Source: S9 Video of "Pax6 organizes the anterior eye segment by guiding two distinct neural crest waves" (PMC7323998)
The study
The authors film cranial neural crest cells near the developing zebrafish eye and test whether the duplicated transcription factor genes pax6a and pax6b affect their behaviour.

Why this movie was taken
It compares two live embryos in lateral view. Left: pax6a+/+;pax6b+/-, labelled WT-like. Right: pax6a-/-;pax6b-/-, double homozygous mutant. Neural crest cells carry a sox10-driven Eos protein, photoconverted from green to red (shown magenta) at 17 hpf. Magenta is protein made before conversion; green is protein made afterwards, so the sox10 reporter stayed active; white is both. The authors use this to separate two groups, called 1°NC (magenta) and 2°NC (green). Fluorescence is merged over bright field (grey). The video caption names a membrane Eos line, but the matching figure names a nuclear one (h2a-tdEosFP), which fits the spot-like signal. Printed clock 18.000 to 28.458 hpf; frame interval not stated. Scale bar 50 µm.

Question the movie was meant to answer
Where do the magenta and green neural crest cells go relative to the eye over time, and does this differ between the two genotypes?

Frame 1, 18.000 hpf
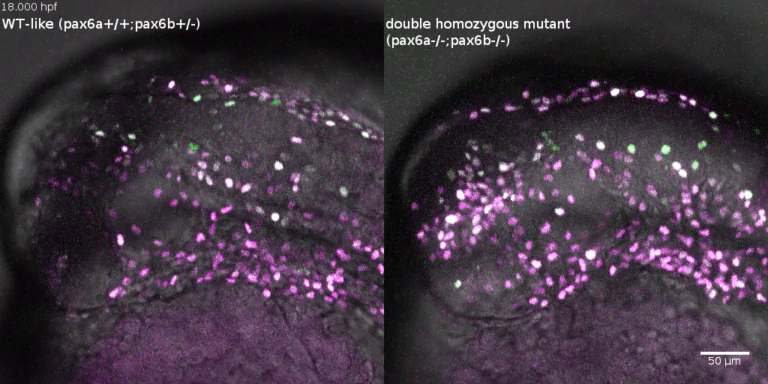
Cranial neural crest cells leave the dorsal neural tube and migrate around the optic cup. In fish and other vertebrates they supply periocular mesenchyme, including parts of the cornea and iris, as well as jaw skeleton and pigment cells. Pax6 acts mainly in the lens, surface ectoderm and retina, so losing both copies could misroute crest indirectly, by changing the tissue they travel over. A direct effect is not excluded, because pax6b is also expressed weakly in eye mesenchyme thought to be migrating crest (PMC4334901). The movie tests the outcome by following sox10-Eos nuclei: magenta protein predates 17 hpf, while green protein reports sox10 activity since.

At 18 hpf crest is already dispersed in both embryos. Nuclei line the dorsal midline, scatter over the side of the head behind and above the eye, and crowd into a ventral stream between head and yolk. Most are still magenta-dominated, as expected one hour after conversion. White nuclei have kept making Eos or escaped full conversion, and the few nearly green-only ones, mostly dorsal, probably switched sox10 on late.

The embryos already differ. The double mutant has a dense group of bright magenta and white nuclei at the front of the head, around the upper front of the eye, where the WT-like embryo shows only sparse, dim ones. That could reflect early mislocalised crest, but with one embryo each, differences in tilt or imaging depth could contribute.

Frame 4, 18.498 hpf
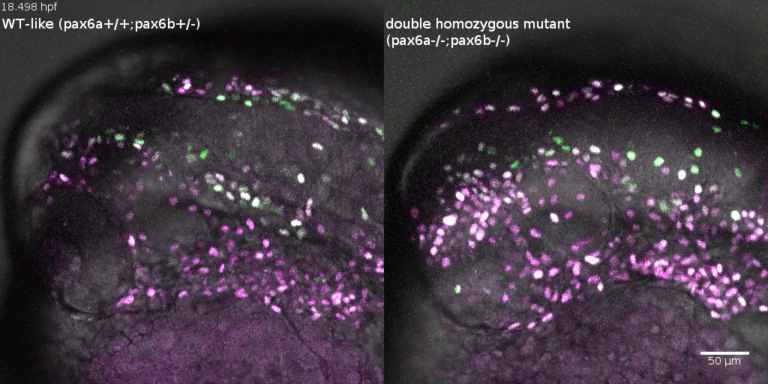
The crest keeps creeping around the eye, and some cells keep making Eos. In the double mutant, a few magenta nuclei have moved forward along the lower rim of the eye, a shift larger than the slight sinking of the whole head. The WT-like ventral stream shows no clear net advance. Behind the WT-like eye, a diagonal band of nuclei has turned from pinkish white toward green-white, so sox10-driven production is probably continuing there, diluting the older red protein. The green nuclei above and behind the mutant eye barely move, while two neighbouring white ones separate.

The mutant's anterior cluster persists without obvious dispersal. However, WT-like magenta nuclei also become distinct above the front of the eye, just as its outline sharpens, so some were probably already there and came into better view. This weakens the earlier impression that WT-like anterior crest is nearly absent, though the mutant cluster is still larger and denser.

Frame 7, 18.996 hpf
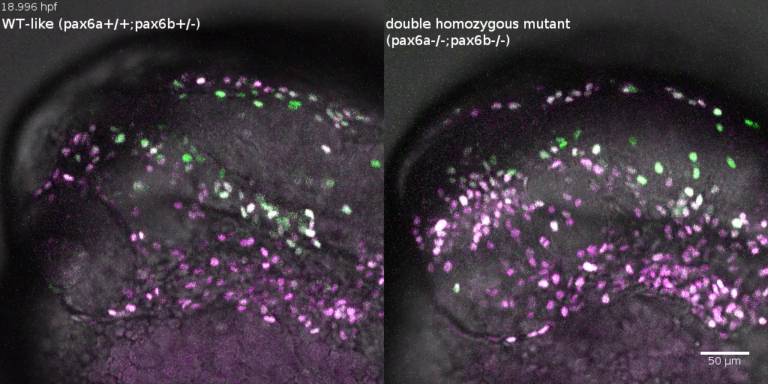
Crest cells behind the eye are now moving ventrally, most clearly those still making Eos. In the WT-like embryo, the white-green band noted earlier packs into a tighter cluster, and a bright white cell above it descends roughly 35 µm to join it. Probably late-emerging crest is feeding into a stream already taken by the older magenta cells, though labelled placode or ganglion tissue could contribute.

The older crest is still migrating too: the leading magenta cells under the WT-like eye begin to slide forward along its lower rim, by about 10 µm.

The mutant has similar ventral movement: two white cells and one green cell behind the eye shift down by about 15–25 µm, more than the local tissue sinking, while neighbouring green cells barely move. Ventral migration of the later group is therefore not abolished without Pax6. Around the mutant eye little progresses. The cells on its lower rim sink with the tissue rather than advancing further, and the anterior cluster stays dense. WT-like anterior magenta cells look more numerous and compact, further weakening the early impression that they were nearly absent.

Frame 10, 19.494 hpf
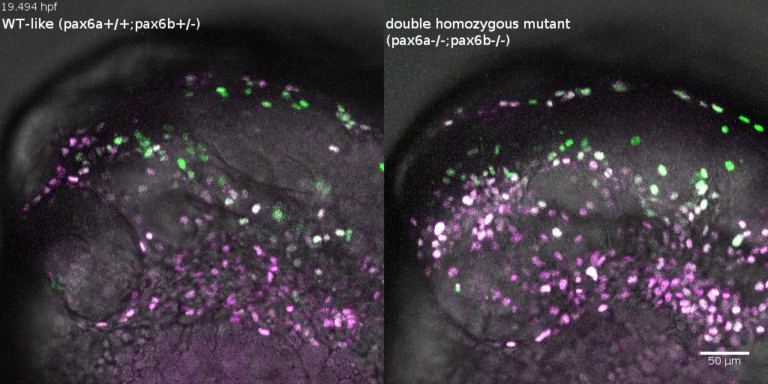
Crest cells that kept sox10 active after conversion are moving toward the dorsal eye and down the side of the head, while most older cells hold position. In the WT-like embryo, the few green-rich nuclei above and behind the eye become a denser band reaching the anterior magenta group. This probably combines arriving 2°NC with rising Eos, though the sharper eye outline suggests a focus change also revealed some cells.

An exception among the older cells is at the ventral eye: the leading WT-like magenta cell flattens against the lower rim and gains another 10 µm forward while the eye itself drifts slightly backward, so 1°NC is still wrapping the cup from below. Its counterparts under the mutant eye stay put.

The WT-like cluster behind the eye has loosened and dimmed, so its packing was temporary or partly an effect of depth. A white-green cell just behind it descends about 25 µm.

In the mutant, two green cells descend behind two nearly stationary white ones, forming a compact file. The upper green cell drops about 17 µm while the lone green cells on either side barely move, which suggests a shared path rather than tissue drift. The mutant's dense anterior cluster persists, with few green nuclei along its upper edge.

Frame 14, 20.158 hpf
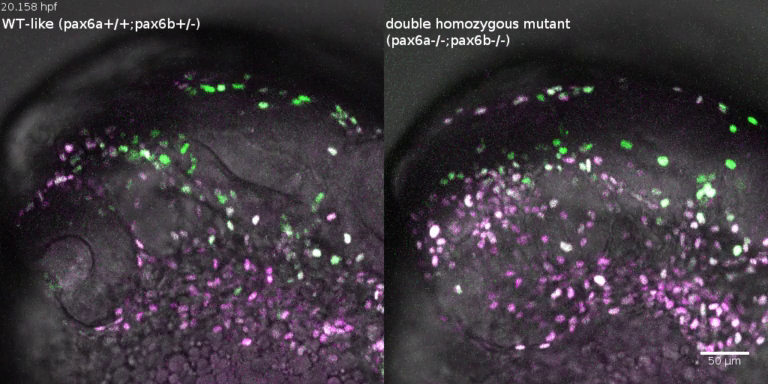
In both embryos, sox10-active crest keeps moving ventrally behind the eye. In the mutant, the file noted earlier closes up: its upper green and white-green cells catch one another and bunch into a tight group, while the white cells below advance about 13 µm. Two lone green cells in front move apart, one down and one slightly up, so no single tissue drift explains everything. However, crest along the back and lower rim of the mutant eye shifts a similar distance ventrally and backward, so tissue movement probably contributes.

In the WT-like embryo, a white-green cell descends about 20 µm behind the eye, while the green-rich band over the dorsal eye becomes more compact, probably through local migration plus continued Eos production.

The WT-like lens is now sharply outlined; the mutant shows no comparable lens. This fits Pax6's known role in lens formation, although focus improves in the WT-like view. The mutant's anterior cluster remains, as does the gap between its magenta cells and the WT-like number.

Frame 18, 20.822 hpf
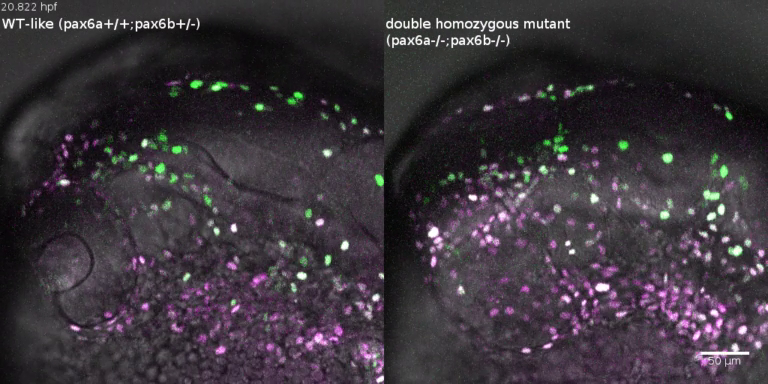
Later, sox10-active crest keeps moving down behind the eye in both embryos. In the WT-like embryo, one white nucleus drops about 28 µm, while a green one and another white one travel roughly 20 µm forward and down. All outpace the small forward drift of nearby dorsal nuclei. The green-rich band above the eye changes from a line to a broader arc without thinning out, so its cells rearrange but stay together as a group. Below the eye, a leading 1°NC cell runs about 25 µm forward along the lower rim, so older crest is still surrounding the WT-like cup.

In the mutant, the tight group unpacks into a dorsoventral file. One white-green cell descends about 20 µm, and the lone green cell above edges toward the others, so the bunching was probably transient crowding on a shared path, not arrest.

A white nucleus at the back of the mutant eye rounds up and is replaced by two small, bright ones about 10 µm apart, almost certainly a mitosis. Crest there still proliferates as well as migrates.

The mutant's anterior magenta cells now trace the dorsal eye margin more clearly, while fewer appear over the eye itself. Rearrangement or a changed focal plane could explain this.

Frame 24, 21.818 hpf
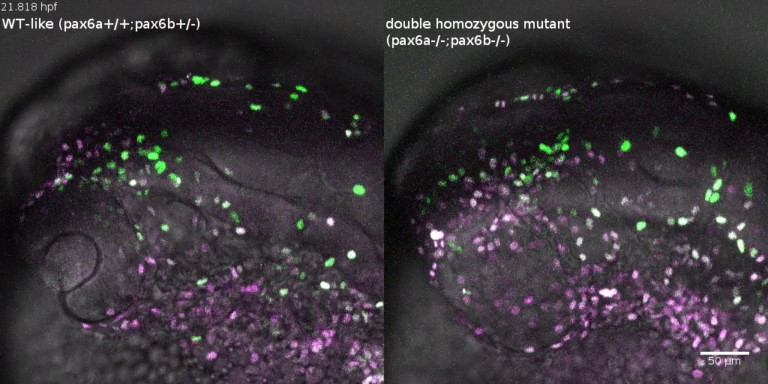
Some later, sox10-active crest cells now turn from a ventral route toward the eye, so the streams fan out. In the mutant, the file behind the eye splits: its upper green cell descends about 19 µm onto two slower green cells, while a white-green cell below leaves the file and travels roughly 30 µm forward in the final half hour. A lone green cell ahead of it covers about 25 µm forward, mostly early. Loss of Pax6 therefore does not abolish directed movement toward the eye at this stage.

Above the eye, 2°NC has gathered into a group in both embryos, with similar packing: the densest patch, about 37 µm in radius, holds around ten green nuclei in each. Assembly of the later crest above the eye therefore does not need Pax6. The mutant group sits along the dorsal edge of the dense magenta cells.

In the WT-like embryo, a green cell far behind the eye moves about 24 µm forward while nearby white cells shift slightly backward. Green nuclei now line the rear eye margin, probably arriving from the dorsal band.

The paired nuclei behind the mutant eye separate from about 10 to 16 µm, supporting mitosis. The mutant's cup margin is now clearer yet shows no lens ring, so poor focus explains less of that difference.

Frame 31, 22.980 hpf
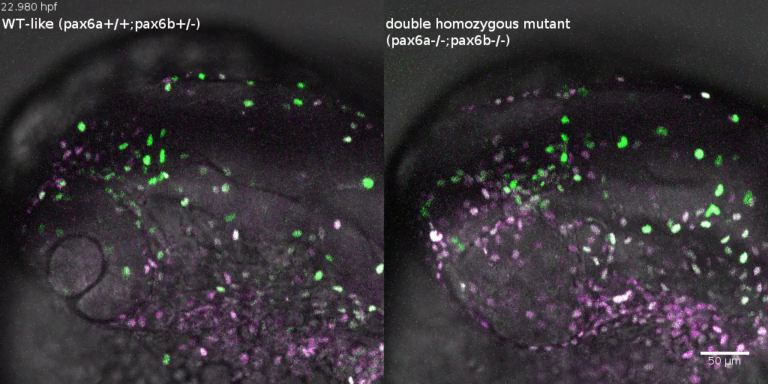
Later crest is now beginning to spread over the WT-like eye, although most of its dorsal group is still together. Part of the green-rich band trails down in a loose line along the upper rear margin. A few green nuclei now lie over the cup near the lens, one probably having crossed the rear margin, although a small focus change could have revealed others.

In the mutant, green cells draw into a group at the upper rim, about as dense as the WT-like one, but over the eye itself almost all nuclei remain magenta or white. Mobility alone does not explain this: one white-green cell slides about 30 µm down and backward behind the eye, joining a short curved chain of elongated nuclei, and the green file farther back descends about 15 µm. The two cells that had turned toward the eye now stall.

A lone green cell above the file moves backward until it nears another green cell, then partly retreats. Contact inhibition, known in crest, could explain this, but one reversal is weak evidence.

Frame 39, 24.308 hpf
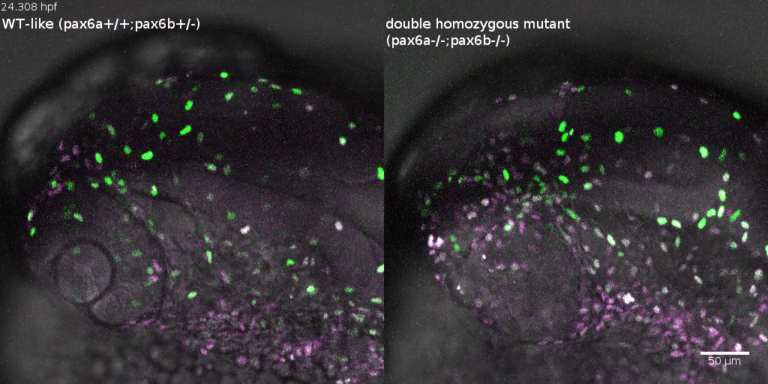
The dorsal 2°NC group now breaks up in the WT-like embryo but holds together in the mutant, and this is where the two embryos part. The WT-like file above the rear of the eye loosens into a diagonal string, and the densest patch falls from about 15 to 8 green nuclei in a little over an hour. One cell drifts backward and another leaves the dorsal midline, while more green nuclei lie over the cup around the lens and at the front of the head, suggesting that released 2°NC spreads over the eye; the clearer rear margin means focus contributes. The timing fits the authors' separate wild-type movie, where these clusters dissolve after 22 hpf.

The mutant patch keeps about 13 green nuclei at the eye's upper rear rim. Several elongated ones line up obliquely from the rim down behind the eye, probably following the tissue boundary, and one green-white cell on this line descends about 18 µm. The lone green cell that earlier turned toward the eye reverses by a similar distance until it nears its neighbour, so its forward route was not sustained. Cells there are motile, which argues for failed dispersal, entry or guidance rather than lost motility.

A very bright, elongated nucleus in the mutant's ventral stream becomes compact and lobed; division, death or overlapping cells could explain it.

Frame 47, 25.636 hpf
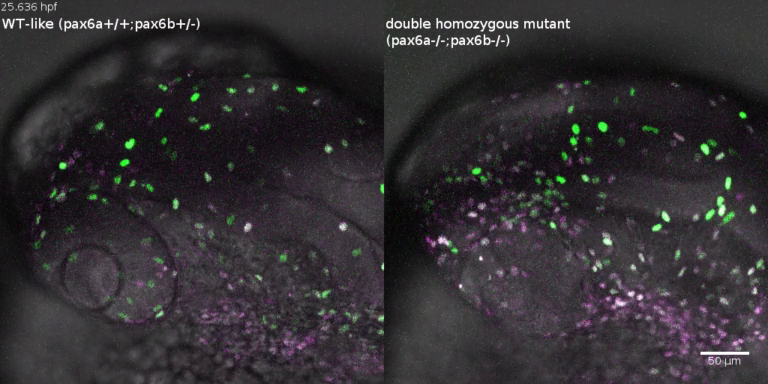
In the WT-like embryo, later crest keeps moving into the eye region. A bright cell above and in front of the eye travels about 38 µm forward, and another from farther back catches up with a neighbour. Behind the eye, a green cell advances roughly 35–40 µm forward and down to the lower rear margin. The eye itself shifts slightly backward, so tissue drift alone cannot explain these movements; this is probably real recruitment from behind as well as from above.

In the mutant, the 2°NC group stays bunched at the upper rear rim. A bright green cell moves about 30 µm forward well above the eye, roughly 50 µm dorsal to its margin, so it shows that mutant crest can travel but does not test whether it can enter the eye. The two cells stalled behind the eye barely advance, while a cell at the top of the file farther back elongates and climbs about 15 µm dorsally. The oblique rim alignment becomes harder to follow, partly because the margin has blurred.

The lobed ventral patch resolves within about half an hour into at least three bright nuclei, the upper two about 9 µm apart and stable afterward. It therefore held several overlapping cells, some perhaps dividing; their lasting brightness argues against death.

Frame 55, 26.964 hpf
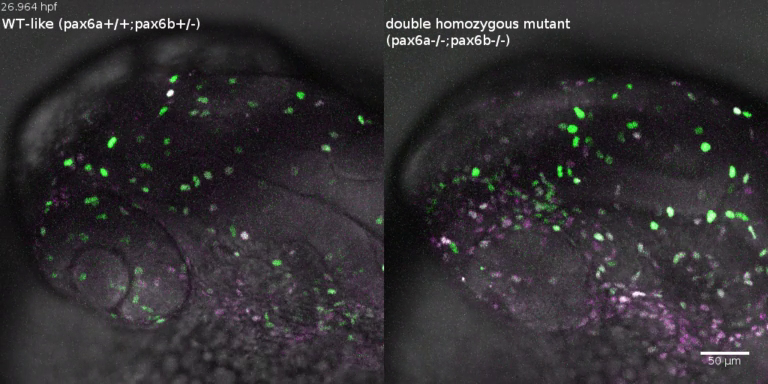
In the WT-like embryo, later crest keeps feeding the eye region from above. Two bright sox10-active cells above the eye move about 18–24 µm forward while the eye itself drifts backward, so this is active migration. Elongated green nuclei now form an oblique line between the lens and the lower rear margin, and another lies over the lens, consistent with 2°NC dispersing across the cup, though the plane cannot tell surface from deeper cells. A white cell appears at the dorsal midline and descends about 20 µm, but remains far from the eye.

Mutant cells still move, but not into the eye. Their 2°NC group stays packed at the upper rear rim, with up to about 16 green nuclei in the densest patch against about 6 anywhere near the WT-like eye, so it has not dissolved three hours after the WT-like group loosened. One bright dorsal cell travels about 28 µm forward and upward to join another group, while the earlier runner well above the eye stops. Farther back, the lower file flattens into a row along a tissue boundary, and two of its nuclei, one paler than the other, slide over each other until they overlap. The two stalled cells separate without advancing. Persistent clustering fits failed dispersal, entry or guidance.

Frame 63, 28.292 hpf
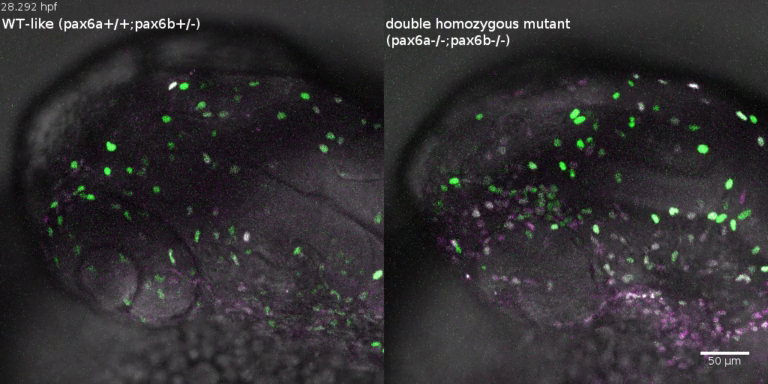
Later crest is still motile in both embryos, but only the WT-like eye holds many of these cells. There, sox10-active nuclei stay scattered around the lens, and elongated ones now lie just inside or along the rear margin, probably arriving from the rim. About 15 lie within the WT-like eye against 7 in the mutant, and most of the mutant's belong to the cluster overlapping its dorsal rim. Recruitment is uneven, however: a green cell behind the WT-like eye moves about 24 µm backward, away from it, and the white midline cell climbs about 8 µm.

In the mutant, the runner above the front of the eye restarts, elongating and covering about 25 µm forward, mostly in the final half hour. Its stop was a pause, and its route stays some 50 µm dorsal to the eye, toward the front of the head.

Farther back, the two overlapping nuclei in the row slide apart again to about 9 µm. They kept different Eos ratios throughout and were separate before they overlapped, so they are neighbours passing each other, not daughters of a division. The scarcity of mutant 2°NC over the lensless eye still goes with motility elsewhere, pointing to failed dispersal, entry or guidance.

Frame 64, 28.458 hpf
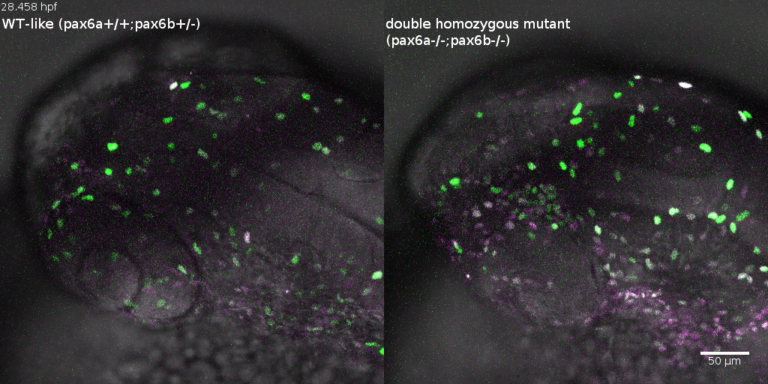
In the last ten minutes, later crest rearranges locally without changing the contrast at the eye. In the WT-like embryo, a green cell slips about 12 µm ventrally along the rear eye margin, while the white and green nuclei just behind it stay put, so this is probably cell movement along the rim. An elongated nucleus just inside the margin also seems to shift ventrally, though one step cannot exclude a change of focal plane.

Mutant crest stays motile away from the eye: two bright neighbours above and behind it separate from about 8 to 12 µm, a white midline cell moves about 8 µm forward, and two cells farther back come together. The runner above the front of the eye pauses again. At the upper rim, about 15 sox10-active nuclei remain packed together, and the authors mark this group in the held final image as a persisting 2°NC cluster.

The movie therefore ends with 2°NC dispersed around the WT-like lens but still clustered at the dorsal rim of the lensless mutant eye. The mutant cells reached the eye and kept moving, so failure to disperse and enter fits best. Missing cues from the lens or surface ectoderm are one possible cause, as is a defect within the crest; neither is tested here.

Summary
Cranial neural crest leaves the dorsal neural tube and supplies mesenchyme around the eye. Older Eos (magenta) marks 1°NC, and Eos made after conversion (green) marks 2°NC with continuing sox10 activity. At 18 hpf, 1°NC was already around both eyes and filled the ventral stream; until about 20.8 hpf some WT-like 1°NC cells kept sliding forward along the lower rim of the cup. From about 18.5 to 22 hpf, 2°NC moved ventrally behind both eyes and gathered above them, into groups of similar density. A lens outline appeared in the WT-like embryo by about 20 hpf; none became visible in the mutant. Between about 23 and 24.3 hpf the WT-like dorsal group dissolved and 2°NC spread over the cup from above, joined from behind by 25.6 hpf. The mutant group never dissolved: it was still packed at the upper rear rim at 28.458 hpf, although cells elsewhere kept migrating. Pax6 is known to act in lens, ectoderm and retina, and pax6b is also weakly expressed in presumed crest-derived mesenchyme (PMC4334901), so the movie cannot show whether the effect is indirect.

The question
Largely answered for these two embryos. 1°NC reaches the eye early in both, but forms a larger, denser anterior-dorsal group in the mutant (18.000 and 19.494 hpf); improving WT-like focus narrows that early difference. 2°NC gathers above both eyes (21.818 hpf). It then disperses over the WT-like cup, where the densest patch falls from about 15 green nuclei at 22.980 hpf to 8 at 24.308 hpf, but stays clustered in the mutant (13 and 13, then 15 at the end). Within the eye outlines drawn by the authors on the held last frame, about 15–18 green nuclei lie in the WT-like eye and 6–8 in the mutant over the final 40 minutes, and about five of the mutant's belong to the cluster overlapping its rim. This points to failed dispersal, entry or guidance rather than lost motility. With one embryo per genotype, changing focus and no depth information, the movie cannot establish penetrance, cause, or whether cells lie on or inside the eye.

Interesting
1. Older magenta signal persists around the mutant eye at 25.636 hpf but is sparse around the WT-like eye, although whole-field magenta fades by similar amounts in the two embryos. Mutant 1°NC might divide less, or remain where WT-like cells disperse. Confidence is low, because depth and conversion strength also matter. Tracking whole depth stacks, with EdU labelling and ratiometric Eos measurements, would test this.

2. Mutant 2°NC assembles above the eye normally but does not dissolve its cluster from 23 hpf onward, when the WT-like group does. The release step, rather than arrival, may need a Pax6-dependent cue or the loss of cell–cell adhesion that such a cue triggers. Confidence is moderate for the timing, low for the mechanism. Lens removal in wild type, wild-type crest transplanted into mutants, and live adhesion reporters would separate tissue cues from crest-intrinsic defects.

3. Some dorsal nuclei are nearly green-only by 18 hpf, suggesting late sox10 onset rather than prolonged expression in older crest. Confidence is moderate, since incomplete conversion could mimic this. Checking conversion immediately after 17 hpf, then converting at several later times and tracing lineages, would test it.

